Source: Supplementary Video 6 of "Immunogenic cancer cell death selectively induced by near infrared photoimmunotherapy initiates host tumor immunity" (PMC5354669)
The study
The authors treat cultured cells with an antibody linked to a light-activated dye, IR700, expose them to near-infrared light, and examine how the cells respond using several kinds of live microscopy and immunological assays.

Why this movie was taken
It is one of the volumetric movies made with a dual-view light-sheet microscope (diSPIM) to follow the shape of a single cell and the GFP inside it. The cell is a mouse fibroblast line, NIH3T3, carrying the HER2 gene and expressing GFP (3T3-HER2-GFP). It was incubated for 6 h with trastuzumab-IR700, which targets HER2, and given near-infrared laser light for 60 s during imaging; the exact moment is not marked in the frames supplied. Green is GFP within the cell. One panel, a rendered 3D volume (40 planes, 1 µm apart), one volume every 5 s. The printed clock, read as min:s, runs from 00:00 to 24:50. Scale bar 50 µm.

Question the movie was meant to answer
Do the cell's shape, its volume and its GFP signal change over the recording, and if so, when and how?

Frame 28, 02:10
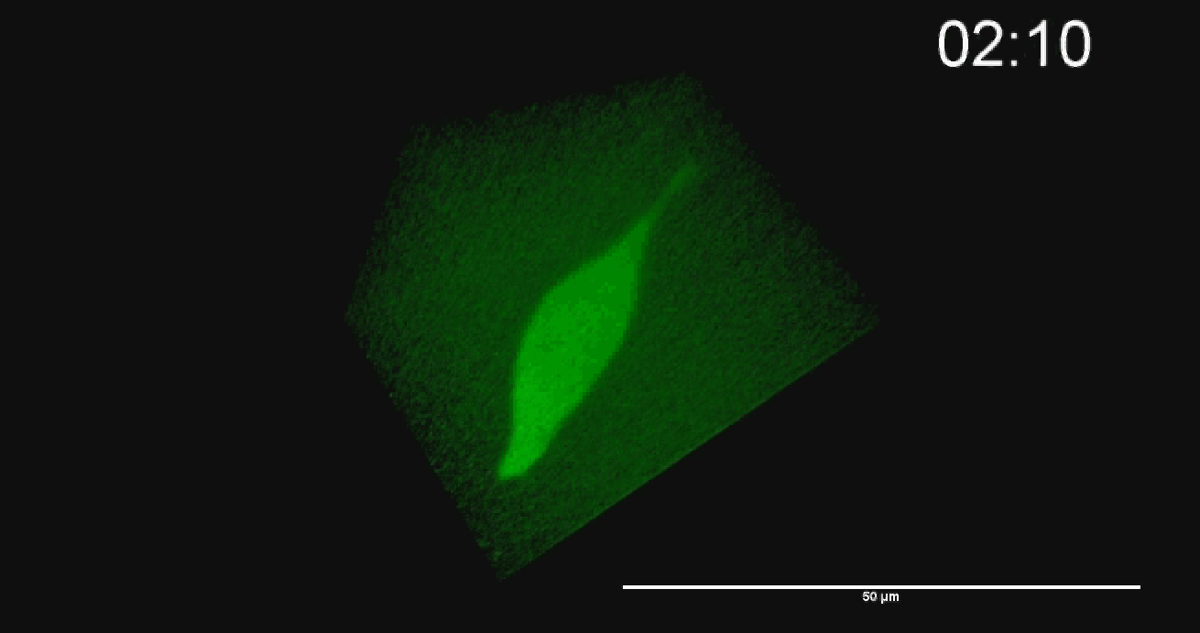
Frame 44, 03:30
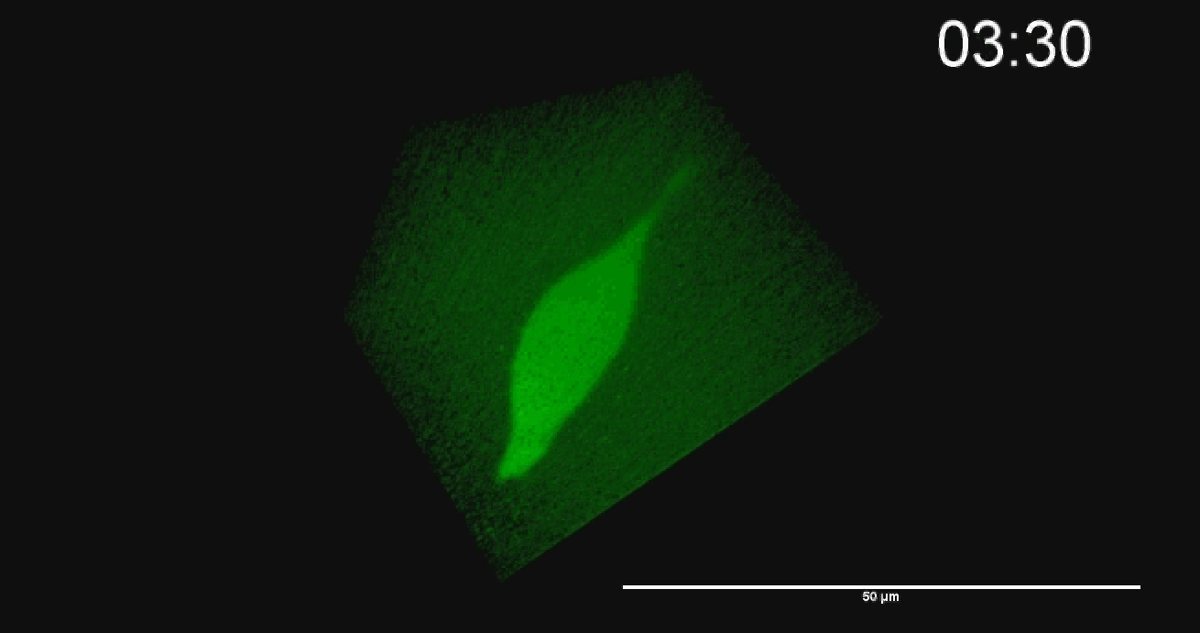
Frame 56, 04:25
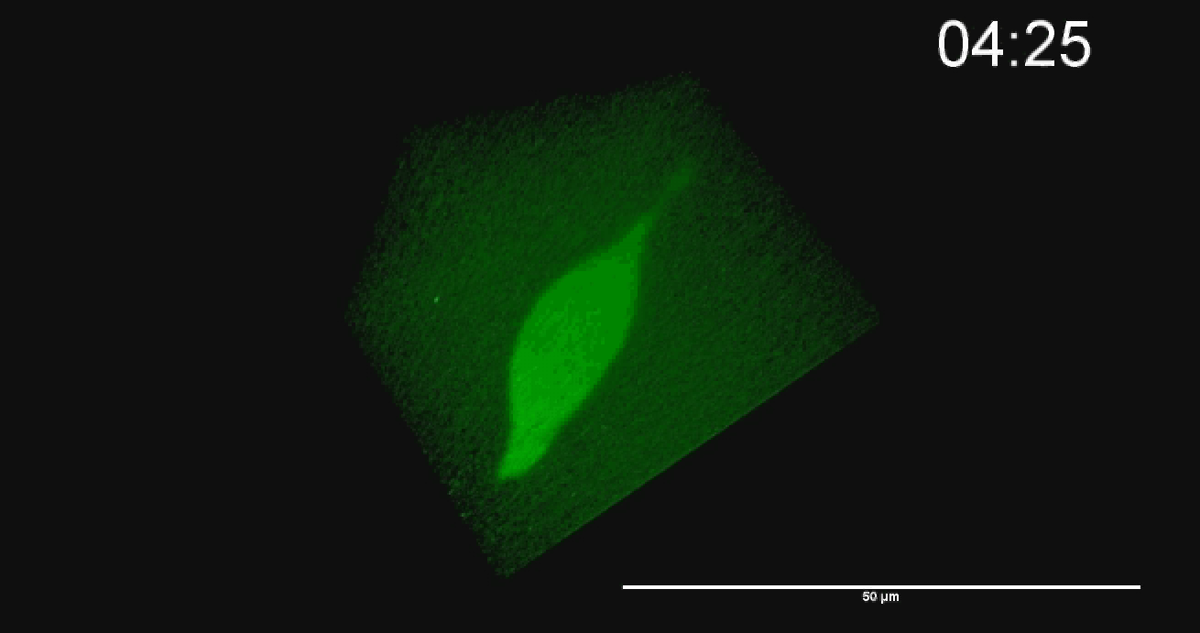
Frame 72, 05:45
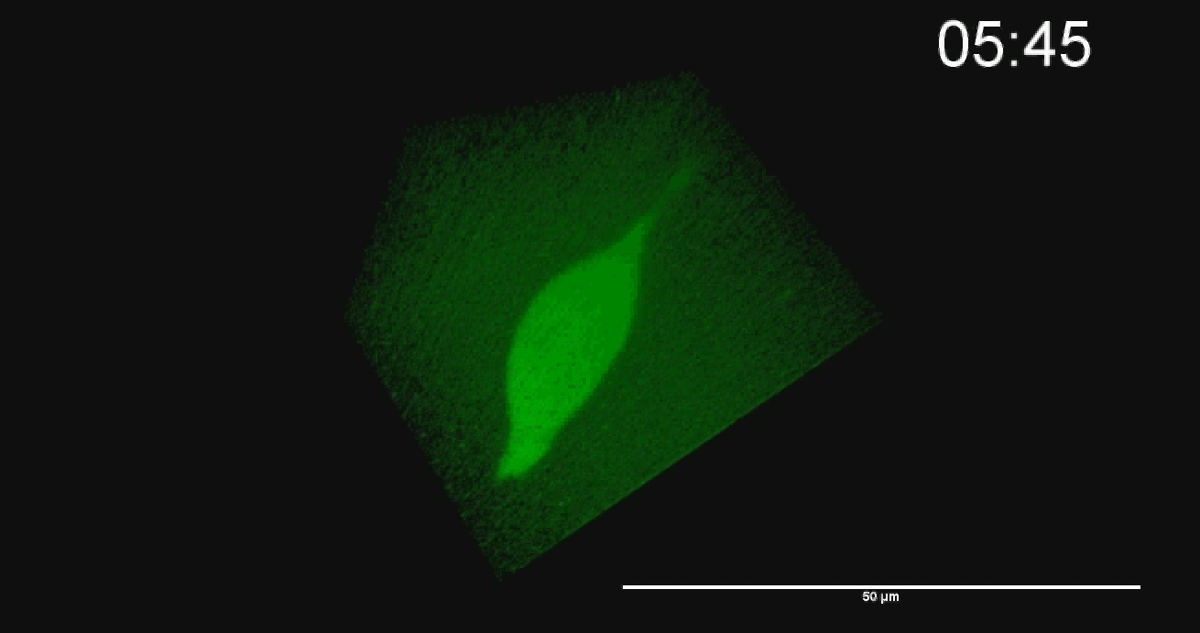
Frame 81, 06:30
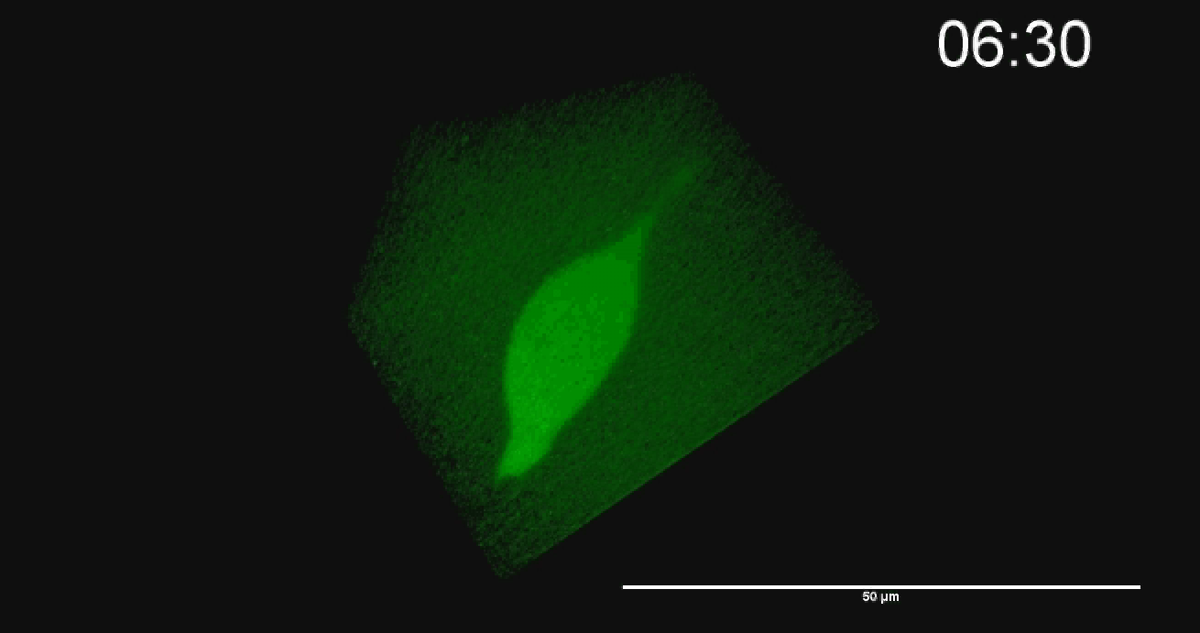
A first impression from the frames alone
Large one-way enlargement that slows and nearly stops without blebbing, rupture or visible GFP loss. Frames: the body goes from a slim spindle to about one and a half times its starting width, the edge stays smooth, and almost no growth is measurable in the last three minutes. Background from the notes: another treated, lit cell (Video 5) swelled, blebbed and lost GFP within minutes. Inference: the response may not be all-or-none. A cell with milder membrane injury may settle into a swollen state set by repair, pumps, cortical tension or spent ion gradients. Whether this cell would survive is unknown, and survivors of this kind would matter for treatment.

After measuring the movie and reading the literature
Treated cell swells without bursting, already reported
After the light treatment this one cell slowly swelled to one and a half times its width without blebbing, bursting or losing its green protein, a response the source paper already plots for four cells; much of the apparent standstill at the end comes from video compression.

The near-stop, the most interesting part of the finding, is not established. The video refreshes fully only at every 24th frame, and cell area climbs as a staircase: 71 of 102 um2 arrives at 12 refreshes. From frame 169 onward the picture barely grows between refreshes even though each new refresh shows a larger cell. The last three minutes contain one refresh, so their flatness is what this file shows throughout its second half. The last refreshed interval, 1 of 11, is smaller than the one before, but the shortfall is within the scatter of the fit.

The rest holds for this one cell. Between frames 28 and 306 it widens from 8.65 to 13.01 um, its projected area grows 1.66-fold, and brightness per pixel falls 30 % while the sum rises about 10 %. GFP is therefore diluted with no visible loss, although the rendering is uncalibrated. The outline stays smooth, while the same kind of measure picks up blebs in Video 5. The untreated, unlit control does not swell. Of three other movies opened, none repeats the whole pattern; Video 2 swells without body rupture but grows a bleb-like end.

The best explanation is slow osmotic swelling through a membrane that still holds GFP. What is seen is swelling and retention; the cause is untested here. A milder injury is inferred because this cell had barely widened by the end of the light, when the bursting cell had gained 23 % in area, but cell shape, dye and light all could differ.

The source paper already shows this. Figure 1Bb draws four non-burst cells with rising volume and unchanged total GFP, and its pictures match this cell. The legend says half burst and half continued swelling beyond 15 min. Figure 1Ba also weighs against the survivor reading: at least one burst cell held a flat volume for minutes and then collapsed. Supplementary Figures 1 and 2 add controls and dye entry, but no non-burst cell followed.

Elsewhere, more light brings earlier rupture in this fibroblast line, and low-target HeLa cells swell without rupture, which that study counts as death, while some cells of the population still form colonies. So an uneven response is known.

What is left is an unproven deceleration after 15 min and an unknown fate. The finding is real in its main part, ordinary, and published.

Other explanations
1. Steady swollen state held by repair, pumps or cortical tension: about 7 %. For: increment drops about threefold in 1 of 11 keyframe intervals. Against: within noise; no pump, calcium or dye test; Figure 1Ba shows at least one burst cell whose volume sat flat from about 5 to 9 min and then collapsed with loss of GFP, so a plateau does not mark a survivor.
2. Slow version of the same death, with rupture after the record: not excluded, and about even for this cell's fate. It is compatible with the best explanation, which concerns swelling only. For: all 5 burst cells in Figure 1Ba swelled first and burst at differing times, roughly 4 to 9 min; the paper calls damage irreversible; swelling without rupture in HeLa is scored as death. Against: this cell shows no leak over about 23 min, longer than any drawn burst cell took.
3. Compression artefact: accounts for much of the late standstill; rejected for the enlargement, present on 12 of 12 keyframes compared with frame 16.
4. Flattening or change of view without volume gain: under 10 %. Falling brightness with growing area could come from flattening; against it, the long axis turned only about 2 degrees and the paper's own non-burst volumes rise. The rendered view cannot measure thickness.

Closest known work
Nearest: PMC5354669 (source; passages read, Figure 1 and Supplementary Figures 1-2 viewed). Same movie and same non-burst class. Left as new: only an unproven deceleration after 15 min.
PMC13184561 (opened): HeLa cells with low target level swell without rupture, later than high-target lines; some cells in the population keep forming colonies. Same: response is not all-or-none. Differs: other antibody and cells, swelling scored as death, no volume curve in the text read.
PMC5732807 (opened): same fibroblast line and conjugate; longer light gives earlier rupture, volume up to about 30 % over baseline first. Same: graded by light. Differs: rupture is the described outcome.
PMC3720895 (opened): electric-pulse pores cause colloid-osmotic swelling, most early necrotic death within 1-2 h. Same proposed physics, different injury.
PMC5420573 and PMC9958824 (not opened; listing only): pump-leak and ion-gradient swelling models.

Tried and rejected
Slope over frames 269-306 at face value: rejected once the 24-frame staircase was found. Plateau model on keyframes: not decisive. My first draft gave 64 of 102 um2 at keyframe jumps; the recount is 71. Otsu and fixed thresholds: replaced by half-height boundaries, kept as a check. Rendered brightness as GFP concentration: rejected as uncalibrated. Fading of the thin process (69 to 30 grey levels above background): noted, not pursued. Searches for a swollen and recovered cell after photoimmunotherapy: none among the titles and openings returned.

